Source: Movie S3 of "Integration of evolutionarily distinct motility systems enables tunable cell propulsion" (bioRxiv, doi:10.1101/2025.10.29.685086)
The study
The authors film single cells of the predatory soil bacterium Myxococcus xanthus, which has two surface motility systems: gliding (A-motility, Agl-Glt motor with focal-adhesion-like sites) and twitching (S-motility, type IV pili that extend, attach and retract). They ask how the two are used by individual cells.

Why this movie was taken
It gives the whole field of view for cells with both systems intact (A⁺S⁺, strain DZ2 background), on a 0.75% agar pad under a coverslip, at room temperature. Left panel: pilin PilA D71C labelled with Atto 565-maleimide, HILO illumination (561 nm), which detects pili within about 1 µm of the surface. Right panel: AglZ-YFP, a cytoplasmic component of the gliding machinery, in TIRF (488 nm); clusters that stay fixed relative to the substrate are read as adhesion sites. Both panels are greyscale. One image every 2 s, clock 0 to 598 s, playback about 50× real time. No scale bar; camera pixel 0.120 µm, so each panel is probably about 61 µm wide.

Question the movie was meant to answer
Where and when are labelled pili and AglZ-YFP clusters seen in individual cells, and how do the cells move?

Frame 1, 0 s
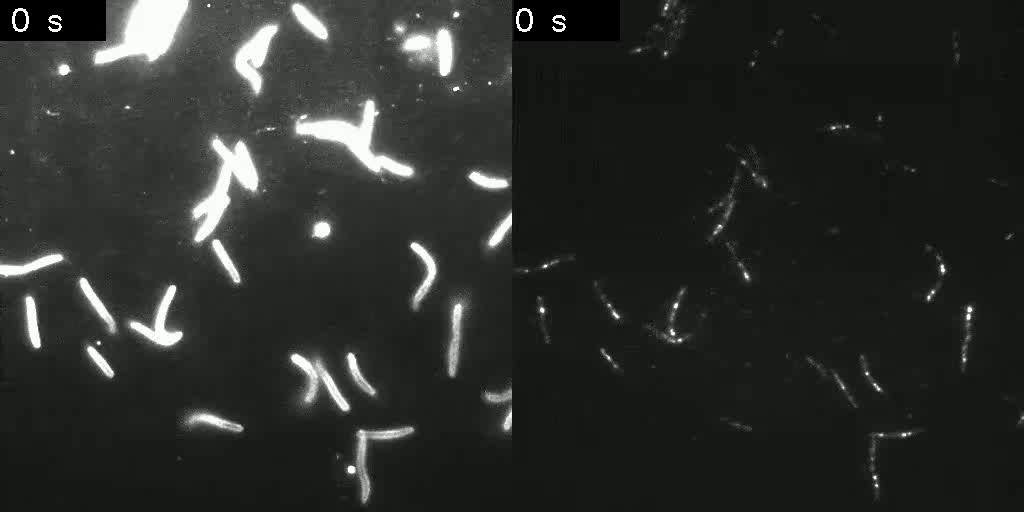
Each *Myxococcus xanthus* rod here carries two engines. In the gliding system, known from other work, Agl-Glt complexes assemble at the leading pole, and inner-membrane motors push against complexes anchored to the substrate, so the cell slides past sites that stay fixed. In the twitching system, type IV pili are built from PilA at the leading pole, attach ahead and retract, pulling the cell; reversals swap the poles of both systems. With both intact, the film asks which engine a cell deploys, when and where.

At the start, cells lie singly or in small clusters. PilA labelling fills or outlines the cell bodies, probably because labelled pilins sit in the envelope pool, including subunits returned by retraction. Few filaments are evident: a short, faint streak lies off one end of the upper central cluster, possibly a pilus or shed pilus material, while most isolated cells show none. Pili could still be too dim, unlabelled, or beyond the roughly 1 µm detection depth.

AglZ-YFP, in contrast, is already clustered in many cells, as several spots along the body and sometimes a bright pole, as in the upright rod at the right. Gliding machinery is therefore probably assembled, but one frame cannot show whether clusters are substrate-fixed, or which cells are moving.

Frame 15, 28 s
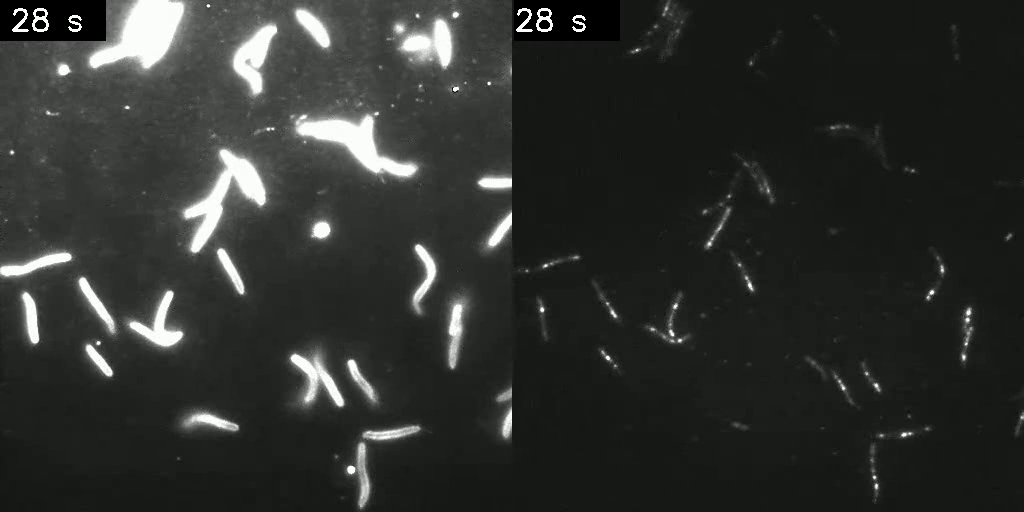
Several cells are now advancing along their long axes, while neighbours with similar AglZ-YFP clusters stay put, so having gliding machinery assembled does not by itself mean a cell is moving. The isolated rod below the central cluster slides away from it by about 1.3 µm in 28 s, nearly 3 µm/min, a pace typical of gliding in other work (PMC4014417 gives a mean near 4 µm/min). The rod at the left edge also advances, the curved cell at right creeps about 0.5 µm toward its lower pole, and within the upper cluster the side-branching cell draws in toward its neighbours.

No PilA filament is evident ahead of the isolated mover, and its displacement is gradual. An AglZ cluster in its rear half holds still on the substrate as the rod slides past, while another stays with the advancing front; two clusters in the curved cell also hold still. That is what adhesion sites plus a leading-pole pool would give, so Agl-Glt gliding is probably driving both, although dim or out-of-depth pili could still contribute.

The PilA streak beside the upper cluster neither extends nor retracts, making shed or surface-stuck material more likely than the active pilus I considered earlier.

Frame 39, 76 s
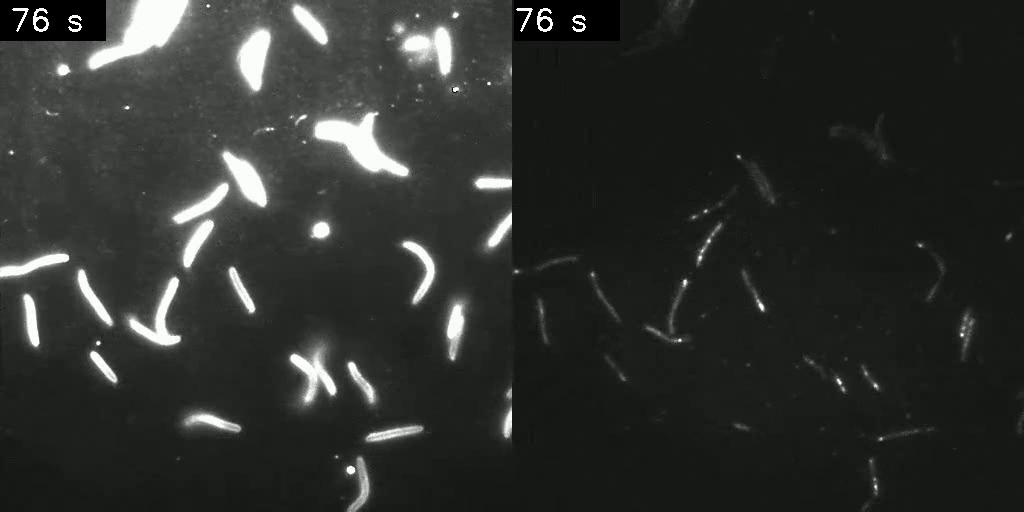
Reversal dominates this interval: at least six cells change direction between about 44 and 62 s. The upright cell of the V-shaped pair first draws back about 1 µm, then from about 50 s advances away from its partner with a bright AglZ-YFP spot at its front. The curved cell on the right creeps on toward its lower pole, turns at about 54 s and slides the other way at up to 6 µm/min; AglZ becomes distinct at its new front only by about 70 s, after movement has begun. The left-edge rod backs out, and the short rod below the bent rod jumps about 1 µm in 8 s while AglZ appears at its new front. Such clustering in time suggests a shared trigger, but none is visible.

The isolated rod does not join in and keeps sliding at about 3 µm/min, with AglZ bright at its front and no visible pilus. In the loosening central cluster, the left cell advances with faint PilA wisps at its leading pole, possibly short pili, so twitching may contribute there.

The upper cluster's end withdraws while PilA fragments stay in place, strengthening the case for shed, surface-stuck pili. AglZ clusters become fewer while the signal along cell bodies stays level, so dispersal around reversals fits better than bleaching.

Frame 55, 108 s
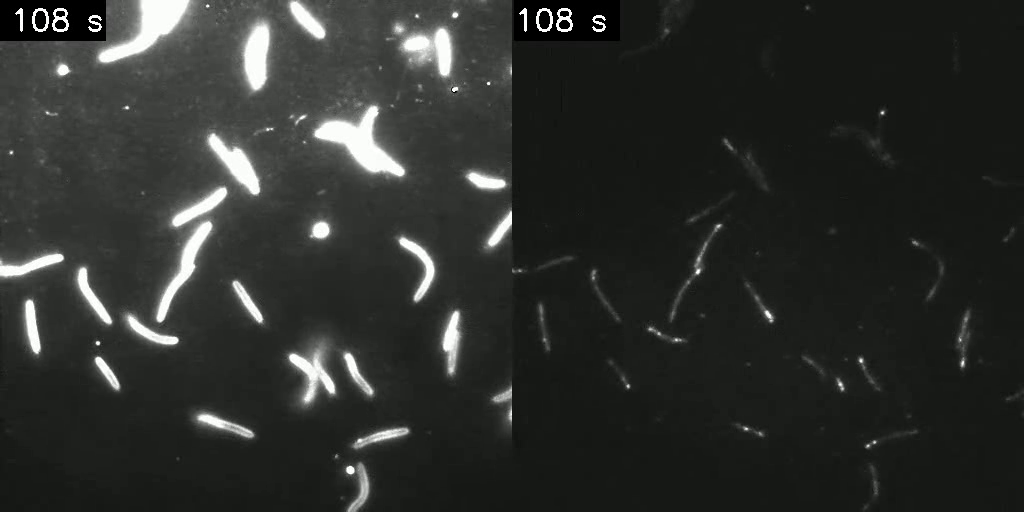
Many isolated cells now travel with their brightest AglZ-YFP cluster at the front, probably because gliding complexes assemble at the leading pole. The isolated rod holds about 3 µm/min, while the cell to its lower right sets off toward its other end as AglZ concentrates there. None shows a clear pilus ahead, favouring gliding without excluding unseen twitching.

Not every step is slow. The blurred, probably tilted cell left of the bottom pair moves about 1 µm between 76 and 86 s, peaking near 7 µm/min, with no resolvable filament. Release of a held attachment or a pull by unseen pili could each produce such a burst.

The branching cell of the upper cluster, which earlier drew inward, now pushes outward, and an AglZ spot strengthens at its outer tip from about 92 s, adding another reversal with polarity switching.

The upright cell of the former V contacts the cell ahead by 82 s and then overlaps it side by side, so contact does not stop it. The AglZ spot at the junction could belong to either cell. In the central pair, one cell slides out past its neighbour at roughly 5 µm/min; faint PilA wisps at its tip leave twitching assistance possible.

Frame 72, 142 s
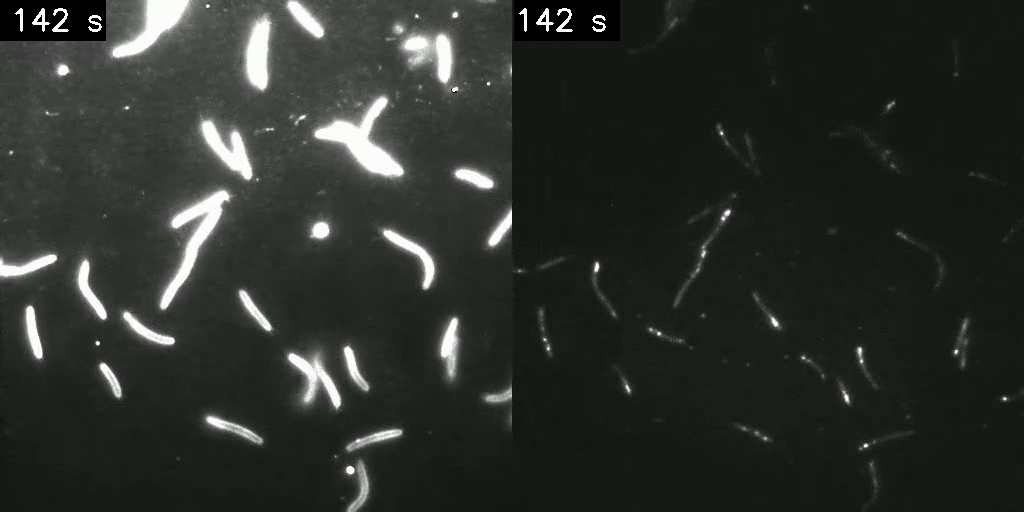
Agl-Glt gliding probably still carries most of the traffic, but a pilus-like filament now appears on one mover. The curved cell on the right advances about 2 µm, its rear following the bend its front traced, and a faint PilA wisp emerges from its leading pole at about 134 s, reaches roughly 1.5 µm near 138 s and is fainter and shorter by 142 s. The cell was already moving at 3–4 µm/min before the wisp appeared and does not speed up with it, so any twitching contribution is unresolved.

The isolated rod continues at 2–3 µm/min with strong front AglZ and no clear pilus. The tilted cell left of the bottom pair makes another burst of nearly 1 µm at 128–136 s without a visible filament. AglZ also strengthens at the leading poles of several other cells, in line with reassembly at new fronts.

The overlapping file of two cells advances together until its lead cell reaches a nearly stationary neighbour with weak AglZ. The central pair moves the same way, its front ends splaying while its rears stay together. The branching cell keeps pushing outward, supporting its reversal. Its AglZ signal lags behind the advancing tip, as an adhesion site might, but is too variable to call substrate-fixed.

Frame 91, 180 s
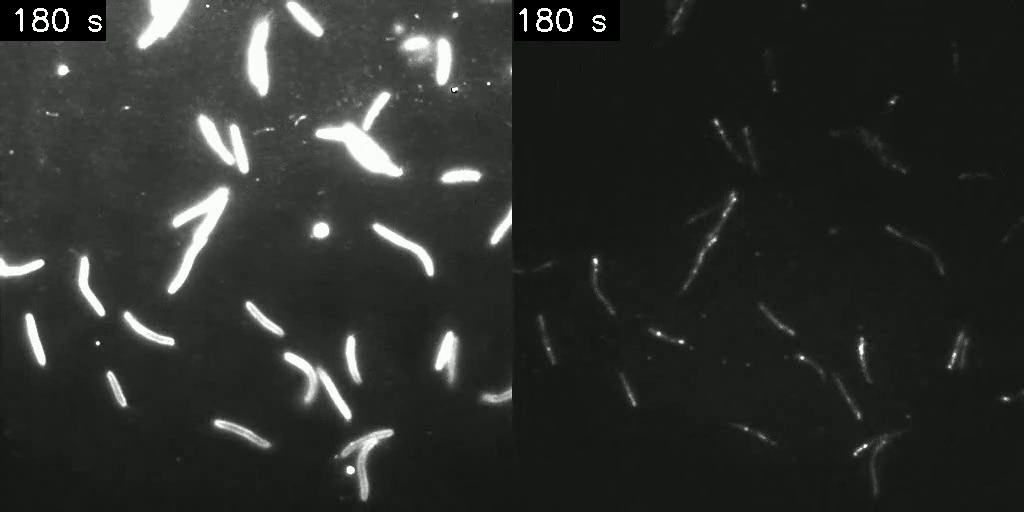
Agl-Glt gliding probably still drives most cells, and a bright leading AglZ-YFP cluster is not needed moment by moment. The isolated rod holds about 2.5 µm/min, yet its front cluster appears to fall behind the advancing pole and is dim by 180 s. That would fit an adhesion site left behind and then dispersed. In the overlapping file, by contrast, the front AglZ spot travels about 2 µm with its cell, as a leading-pole pool would. One curving mover keeps a similar pace with weak AglZ, while the stationary horizontal cell at lower left keeps bright spots and gains AglZ at its right pole from about 164 s, so cluster brightness predicts neither motion nor speed.

Contacts also loosen. The file slides alongside its stationary neighbour, and the central pair's rears separate. At the bottom, one cell runs into another's side by about 154–160 s, and the other keeps moving.

The branching cell's continued outward travel supports its reversal. The curved cell straightens while advancing at about 2 µm/min; its PilA wisp is no longer visible after about 146 s and its advance slows only gradually, so nothing ties its motion to that pilus.

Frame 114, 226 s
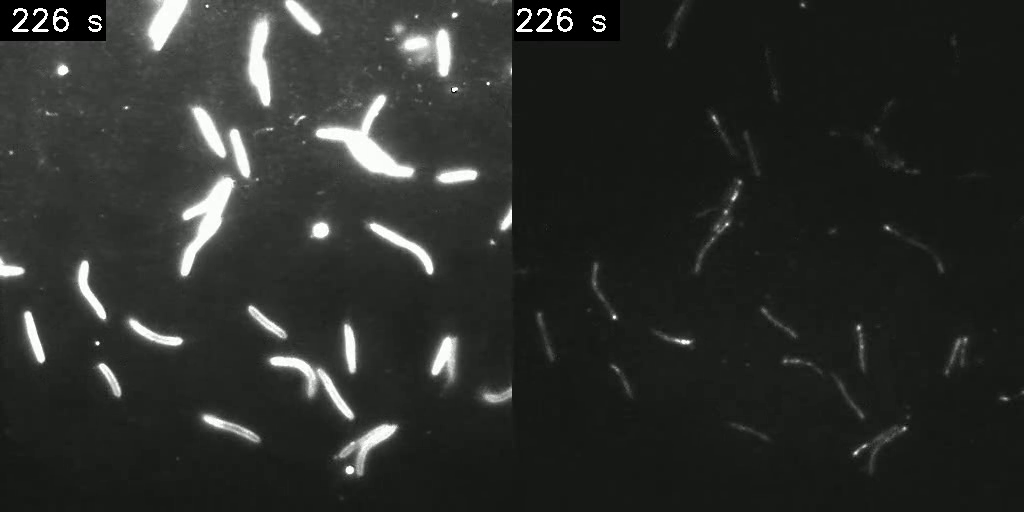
Near 200 s a second group of cells changes direction or stops, with AglZ-YFP moving between poles. The bent rod at left holds a bright AglZ cluster at its upper pole until about 204 s, starts creeping the other way at about 206 s, and shows bright AglZ at the opposite pole only by about 222 s. The short rod below it gathers AglZ at its new front by about 202 s and backs up from 208 s at up to 5 µm/min. The horizontal cell leaves its long pause at about 200 s toward the pole that had gained AglZ. The isolated rod stops at about 200 s, after its front cluster disperses. So the order of AglZ relocation and movement differs between cells.

In the upper cluster, the branching cell's outer AglZ spot fades and its tip draws slightly inward, hinting at a second reversal. The central pair separates as its members move in opposite directions.

Contact guides cells more than it stops them. At the bottom, the cell that ran into another's side advances bending alongside it. In the overlapping file, the trailing cell probably slides up beside its leader.

Faint PilA specks lie near the file's front, but without resolved extension or retraction. Agl-Glt gliding remains favoured, with twitching assistance unresolved.

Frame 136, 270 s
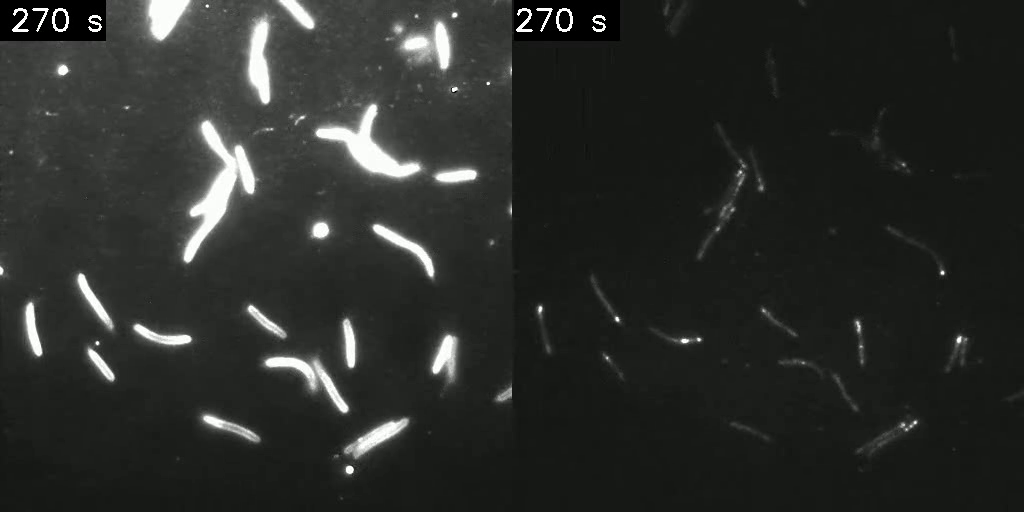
Several cells now reverse, and here AglZ relocation accompanies the change in direction. The left member of the separated central pair stays put until about 240 s while AglZ-YFP fades at its upper pole. It then slides the other way by about 2 µm, meeting the tip of the cluster below. The curved cell at right, now sinuous, turns at about 242 s; AglZ fades at the old front by about 250 s and brightens at the new one from about 254 s, and by 270 s the cell has moved about 0.7 µm that way. Its gliding machinery repolarises as movement restarts, within roughly 10 s.

The bent rod's reversal holds up: it continues about 1.4 µm and straightens. From 240 s its AglZ cluster stays nearly fixed while the pole advances about 0.8 µm past it, as expected for an adhesion site. The isolated rod stays almost still with AglZ at the pole that had been its rear, so it has probably repolarised before moving. The branching cell draws further inward, supporting its second reversal.

At the bottom, the splayed rear of one cell swings into line beside its neighbour, so contact is aligning them. PilA shows no resolved extension or retraction, favouring Agl-Glt gliding without excluding twitching.

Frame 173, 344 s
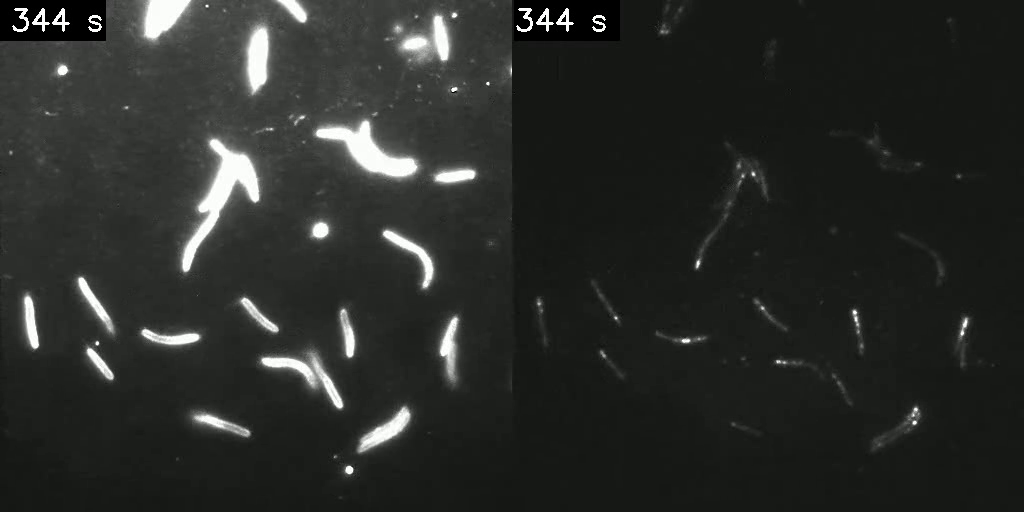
The isolated rod now reverses: after pausing, it backs up about 1.1 µm toward its former rear pole, where AglZ-YFP already sat. That cluster holds nearly still while the pole passes it, as expected for an adhesion site. At 342–344 s a faint PilA filament begins to emerge from this new leading pole, after the reversal is under way.

The sinuous cell at right continues its reversal by about 1.5 µm. Its AglZ cluster stays fixed until about 332 s as the pole passes it, then disperses as the cell almost stops. The horizontal cell slides about 1 µm past another fixed cluster. The bent rod moves only about 0.5 µm and stops by about 300 s, its cluster still in place, so an anchored cluster does not guarantee movement.

In the central cluster, the lower end creeps inward until about 306 s, then slides outward at roughly 2.5 µm/min. AglZ brightens at its leading pole by 332 s, after movement is already visible, so strong polar accumulation is probably not needed to start. The reversed member of the former pair slides into the cluster's other end, while the branching cell draws in another 2 µm.

The surface-stuck PilA streaks stay put; Agl-Glt gliding remains favoured.

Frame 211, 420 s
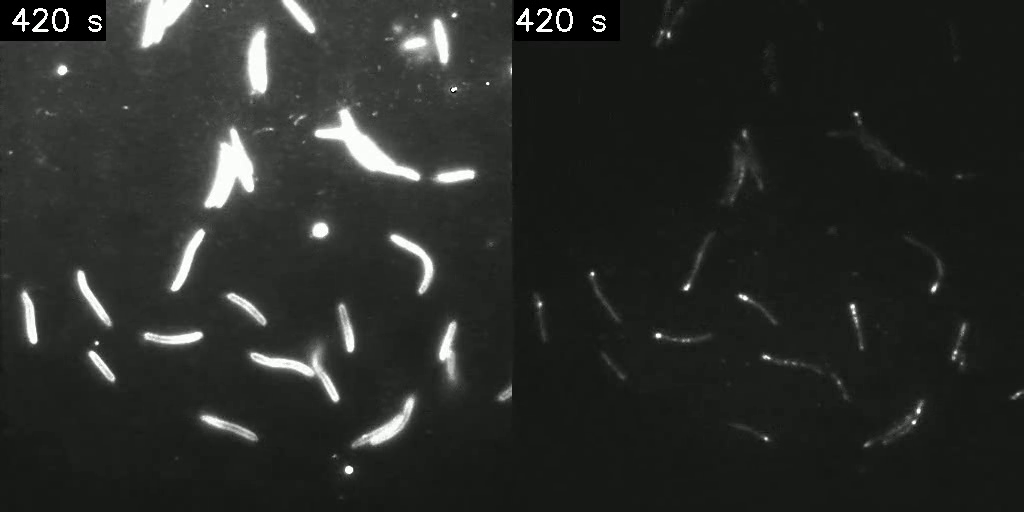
One pilus is now seen through its whole life. The filament emerging from the isolated rod's new leading pole lengthens to roughly 4 µm by about 354 s, with a brighter spot at its far end. At 356–358 s only a short stub and separate specks remain, and at 360 s it is gone. Rapid retraction, a break or the filament leaving the lit layer could each explain the loss. The rod slides at about 1.3 µm/min before, during and after, so no pull is evident and Agl-Glt gliding accounts for the motion.

Other cells repolarise. The left bent rod reverses again: it starts back at about 386 s as AglZ-YFP fades at its lower pole, and AglZ appears at the upper pole by 408 s, after about 0.5 µm of travel. The horizontal cell to its right stalls as AglZ builds at its left pole, probably preparing to reverse.

The central cluster's lower cell breaks free, advancing about 2.5 µm. Its polar AglZ dims and rebrightens along the way. In the upper cluster, the old branch withdraws while a different tip emerges beside it with AglZ in front, so this is probably another cell rather than a third reversal.

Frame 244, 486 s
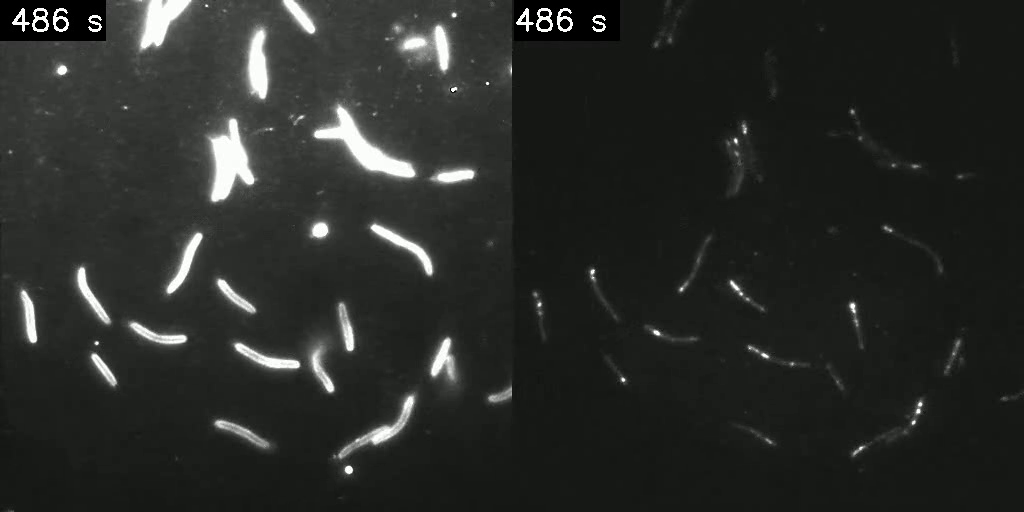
Suspected repolarisation now becomes movement, and gliding is seen directly as sliding past fixed sites. The stalled horizontal cell at left reverses toward the pole where AglZ-YFP had built up. Its bright cluster stays nearly in place while that pole advances about 1.8 µm beyond it, one of the clearest substrate-fixed adhesion sites. The S-shaped cell below centre likewise keeps a nearly fixed cluster while AglZ appears nearer its front, probably as a newer site.

The sinuous cell at right reverses again: it turns at about 424 s while AglZ at the lower pole is fading, and travels about 2.5 µm. AglZ becomes distinct at the new front only by 464–476 s. This again suggests that strong polar accumulation is not needed to start.

The isolated rod keeps gliding back at 1–2.5 µm/min. The tilted cell left of the bottom pair makes another burst, moving nearly 1 µm within 10 s around 420 s, with AglZ at its front and no visible pilus.

In the bottom pair, one cell slides about 2 µm out along its neighbour with AglZ in front. In the central cluster, a new tip emerges as the opposite end withdraws.

No pilus is resolved here, so Agl-Glt gliding remains favoured, with unseen twitching possible.

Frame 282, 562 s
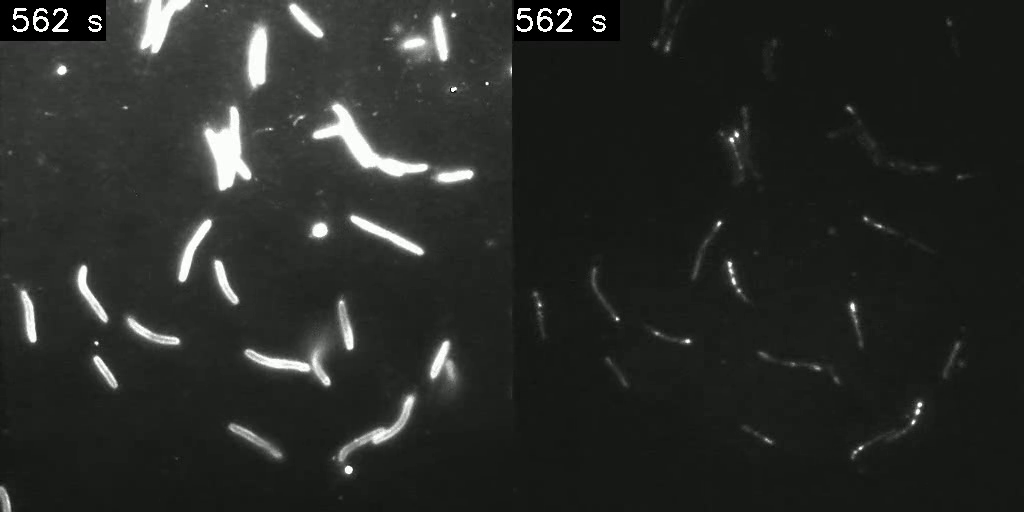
Polarity switching is widespread now, and in three cells the reversal is carried through to movement. The rod below the central cluster holds AglZ-YFP at its lower pole at 486 s but starts backing up at about 500 s. AglZ becomes bright at its new leading pole only around 524–530 s, again suggesting that strong polar accumulation can follow the start of gliding. The left bent rod behaves likewise: it advances about 0.8 µm, turns at about 534 s and has come back 0.6 µm by 562 s, while AglZ leaves the upper pole and appears at the lower one only at about 552–562 s. The S-shaped cell below centre stops and reverses after about 512 s, travelling just over 1 µm to meet its neighbour as AglZ strengthens toward the new front.

The horizontal cell does the opposite: it halts by about 530 s and gains AglZ at its right pole at about 544 s, still without moving, so it has probably repolarised first.

The sinuous cell glides steadily at about 2 µm/min with AglZ at its front. The isolated rod, on its return trip, gains a spot nearer its front while another lies close to an earlier cluster position, as sequential adhesion sites might.

A faint PilA wisp at a cluster tip around 536 s is too brief to establish twitching.

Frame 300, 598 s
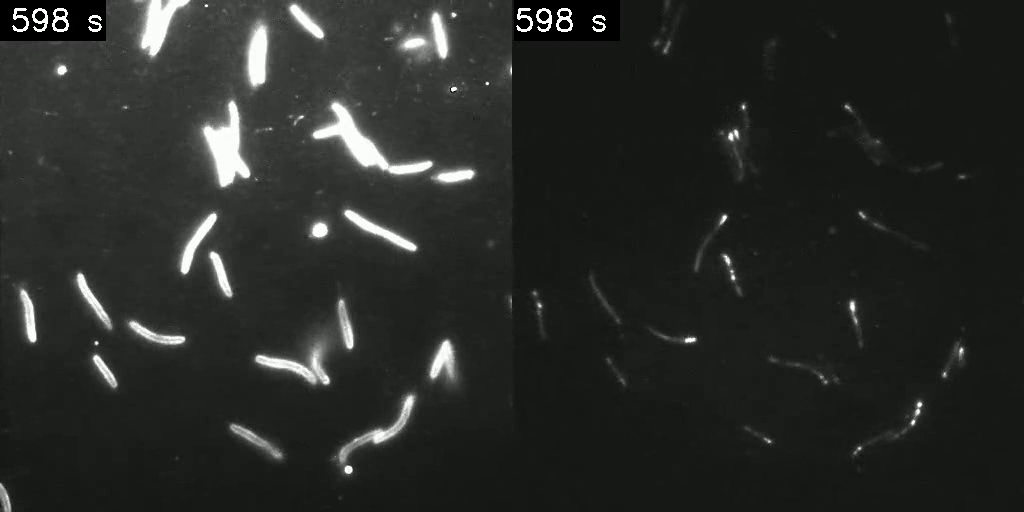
The horizontal cell now moves toward the pole that had gained AglZ-YFP, advancing about 0.6 µm with AglZ still bright in front, so relocation precedes movement here. The bent rod, already moving back before its AglZ switched, slides another 0.9 µm in this third change of direction, and its new AglZ cluster dims by about 574 s. Other cells also started before strong polar accumulation, so no single order holds.

The rod below the central cluster, the isolated rod and the sinuous cell keep gliding at about 1.5–2 µm/min with AglZ toward the front. The isolated rod is now back within 2 µm of where it began. The S-shaped cell meets its neighbour and bends alongside it, while one cell slides free of the upper cluster's end. At far right, a blurred, probably tilted cell comes into focus as AglZ brightens on it, probably through better substrate contact.

The upright rod and bottom pair stay put despite bright AglZ. A faint PilA filament grows from the upright rod's upper pole from about 580 s and is still present at 598 s, yet the rod does not move, so an extended pilus alone does not produce motion. Agl-Glt gliding best fits the movements, though unseen twitching remains possible.

